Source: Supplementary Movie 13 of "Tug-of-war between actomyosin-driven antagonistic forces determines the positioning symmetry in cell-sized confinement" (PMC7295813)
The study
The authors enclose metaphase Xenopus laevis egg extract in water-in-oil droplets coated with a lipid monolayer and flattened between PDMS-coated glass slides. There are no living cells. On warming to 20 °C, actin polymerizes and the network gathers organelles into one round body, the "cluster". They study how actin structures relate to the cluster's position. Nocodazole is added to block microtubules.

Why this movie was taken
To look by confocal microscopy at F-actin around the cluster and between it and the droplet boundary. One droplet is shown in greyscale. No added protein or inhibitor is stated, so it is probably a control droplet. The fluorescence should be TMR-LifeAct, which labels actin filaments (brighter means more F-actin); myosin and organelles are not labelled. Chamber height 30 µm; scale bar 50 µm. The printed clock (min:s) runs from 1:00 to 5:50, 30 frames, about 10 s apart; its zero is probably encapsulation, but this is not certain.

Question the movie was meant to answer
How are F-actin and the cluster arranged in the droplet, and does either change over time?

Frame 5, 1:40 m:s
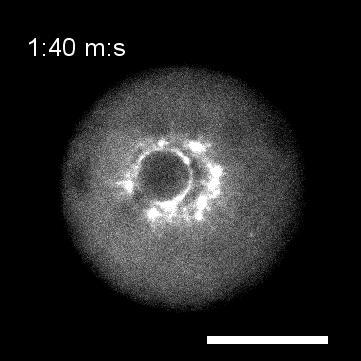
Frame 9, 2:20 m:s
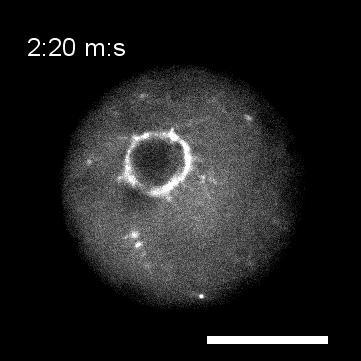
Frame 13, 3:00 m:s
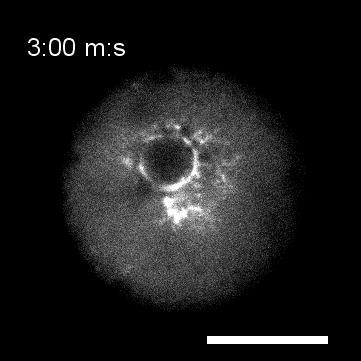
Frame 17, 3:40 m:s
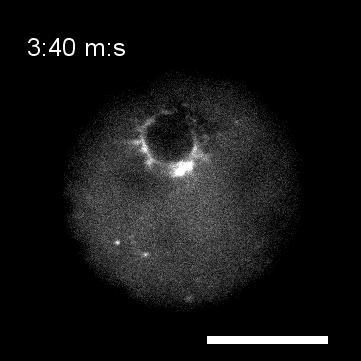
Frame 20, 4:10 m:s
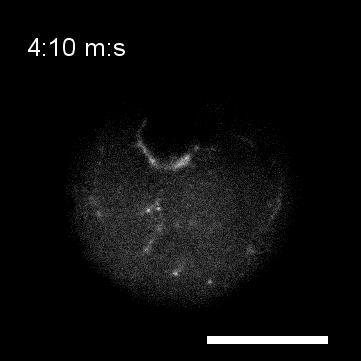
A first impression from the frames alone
A local F-actin hub forms away from the cluster and gathers material before docking, in two successive waves. Frames: a focus visible from about 1:50, well inside the boundary, drifts slowly for about 40 s (roughly 0.3 µm/s) and brightens. It then speeds up while strands and foci join it at 2:40–3:00, and the resulting aggregate docks as one mass. In the third wave a small group of foci (3:40–4:10) becomes a star-like hub with several arms at 4:20, before flank strands link to it at 4:30. Established: actomyosin networks can break into several contraction centres when connectivity is limited. Inference: these hubs compete with the cluster as contraction centres and concentrate delivery on one side. That could explain why the first wave makes an almost complete ring while later waves dock as a lump or crescent.

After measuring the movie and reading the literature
Early actin clump mostly rides the inward wave
In one droplet, small actin clumps form away from the central body and merge before reaching it, but in 22 of 26 tracked steps neighbouring clumps headed more directly toward the droplet centre or the central body than toward the clump, so a separate pulling centre is not shown.

What could not be settled comes first. Myosin is unlabelled, connectivity was not varied, and one droplet was sampled every 10 s. Tracks do not tell whether the wave converges on the cluster or the droplet centre, and that choice affects the hub test. With a cluster-centred baseline, lower-half foci show an extra 0.18 µm/s toward the hub (0.01 to 0.32). The same baseline also gives 0.44 µm/s toward the droplet centre, so it is mis-centred there.

The structures are real. One focus is faint at 1:50 and, at 2:00, lies about 18 µm inside the boundary. It nearly doubles in brightness by 2:30, and fuses with neighbours at 2:50 before meeting the cluster. In the next wave several foci form a branched star at 4:20 and one band at 4:30. That is 2 of 2 waves examined.

The claim that such hubs gather material and compete with the cluster is not supported. Of 26 neighbour steps from 14 tracks, the hub is the best-aligned target in 4, the cluster in 12 and the droplet centre in 10. Among foci on the hub's side, from 2:30 on, it is best in 0 of 15. With a droplet-centred baseline the extra hub-directed speed is -0.08 µm/s (-0.33 to 0.08), while the same test does detect the cluster (+0.41, 0.25 to 0.53) and recovers simulated attraction of 0.3 µm/s. Outer foci mostly move faster than the inner hub and catch up with it, so a shared contraction can bring them together.

Several measurements go the other way. The lower focus aims within 6-9 degrees of the hub in both steps from 2:10 to 2:30; two upper foci do so at 2:40. The hub brightens before anything joins it. A shared contraction underpredicts its rightward motion at 2:10 and 2:30. Shortening along strands could account for this: in Supplementary Fig. 5b a cut ring contracts along its arc and ends as a one-sided crescent. That was not tested here.

The one-sided shell cannot be tied to a hub. Only 2:00-2:10 is free of strong darkening; raw direction fits geometry within 9 degrees, but the background-normalised direction does not. The late crescent lies in a partly dark droplet.

The nearest paper is the source itself. Supplementary Fig. 1 shows foci brightening, linking and moving in. Related droplets show speed rising with distance from the contraction centre and asymmetric actin around off-centre aggregates. What remains is an interior focus that merges before docking, with a possible weak, brief attraction seen in one track.

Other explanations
A. Hub as an independent contraction centre, in either wave (about 12%). For: both early lower-focus steps, early brightening, the cluster-baseline result. Against: 0 of 15 lower-half steps from 2:30 on favour it; droplet-baseline extra is not above zero.

B. Shortening along strands or wave arcs draws foci together (about 40% as a contributor, compatible with the best explanation). For: strands link foci at 2:50 and 4:30; in Supplementary Fig. 5b a cut, open ring contracts along its arc and ends as a one-sided crescent; the hub's extra rightward motion. Against as sole cause: lower foci keep near-constant azimuth at 2:30-2:50. Not tested separately.

C. Foci entering the optical plane from above or below (about 10% as a contributor). For: single plane, 30 µm chamber. Against: smooth tracks over several frames. Not tested.

D. Darkening and display scaling shape the late crescent (likely contributor in wave 3; does not explain foci). For: background 0-2 in upper/right sectors.

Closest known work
Nearest: PMC7295813 (opened; source), Supplementary Fig. 1: same extract, confocal, 10 s; foci brighten in place, link into strands, contract inward. Left as new here: a focus about 18 µm inside the boundary that merges before docking on an off-centre cluster, in one droplet.

PMC7173961 (opened): Xenopus extract droplets; inward speed rises linearly with distance from the contraction centre; off-centre aggregates have skewed flow and asymmetric actin. Explains overtaking and one-sided delivery; differs in steady flow without discrete foci.

PMC3388086 (opened): purified actin/cortexillin/myosin; small secondary clusters by local contraction where connectivity is low. Same idea as the reader's inference; no waves or cluster.

PMC5783953 (abstract only): model in which actomyosin-dense regions nucleate, grow, coalesce and travel.

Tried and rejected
Automatic patch tracking with forward-backward check jumped between foci in fast steps; hand-linked tracks were used, which could bias direction. Free convergence-point fits gave (160,157), (162,168), (182,148) px, near cluster or droplet centre and far from the hub, but steps pointing over 60 degrees away from all three candidates were excluded and the lower-half wave-2 fit was unbounded (n=4). Step-level bootstrap was replaced by a track-level one. The shift-injection check of a check was trivial and is replaced by simulation plus detection of the cluster. My earlier use of 3:30 as a shadow-free shell measurement is withdrawn.

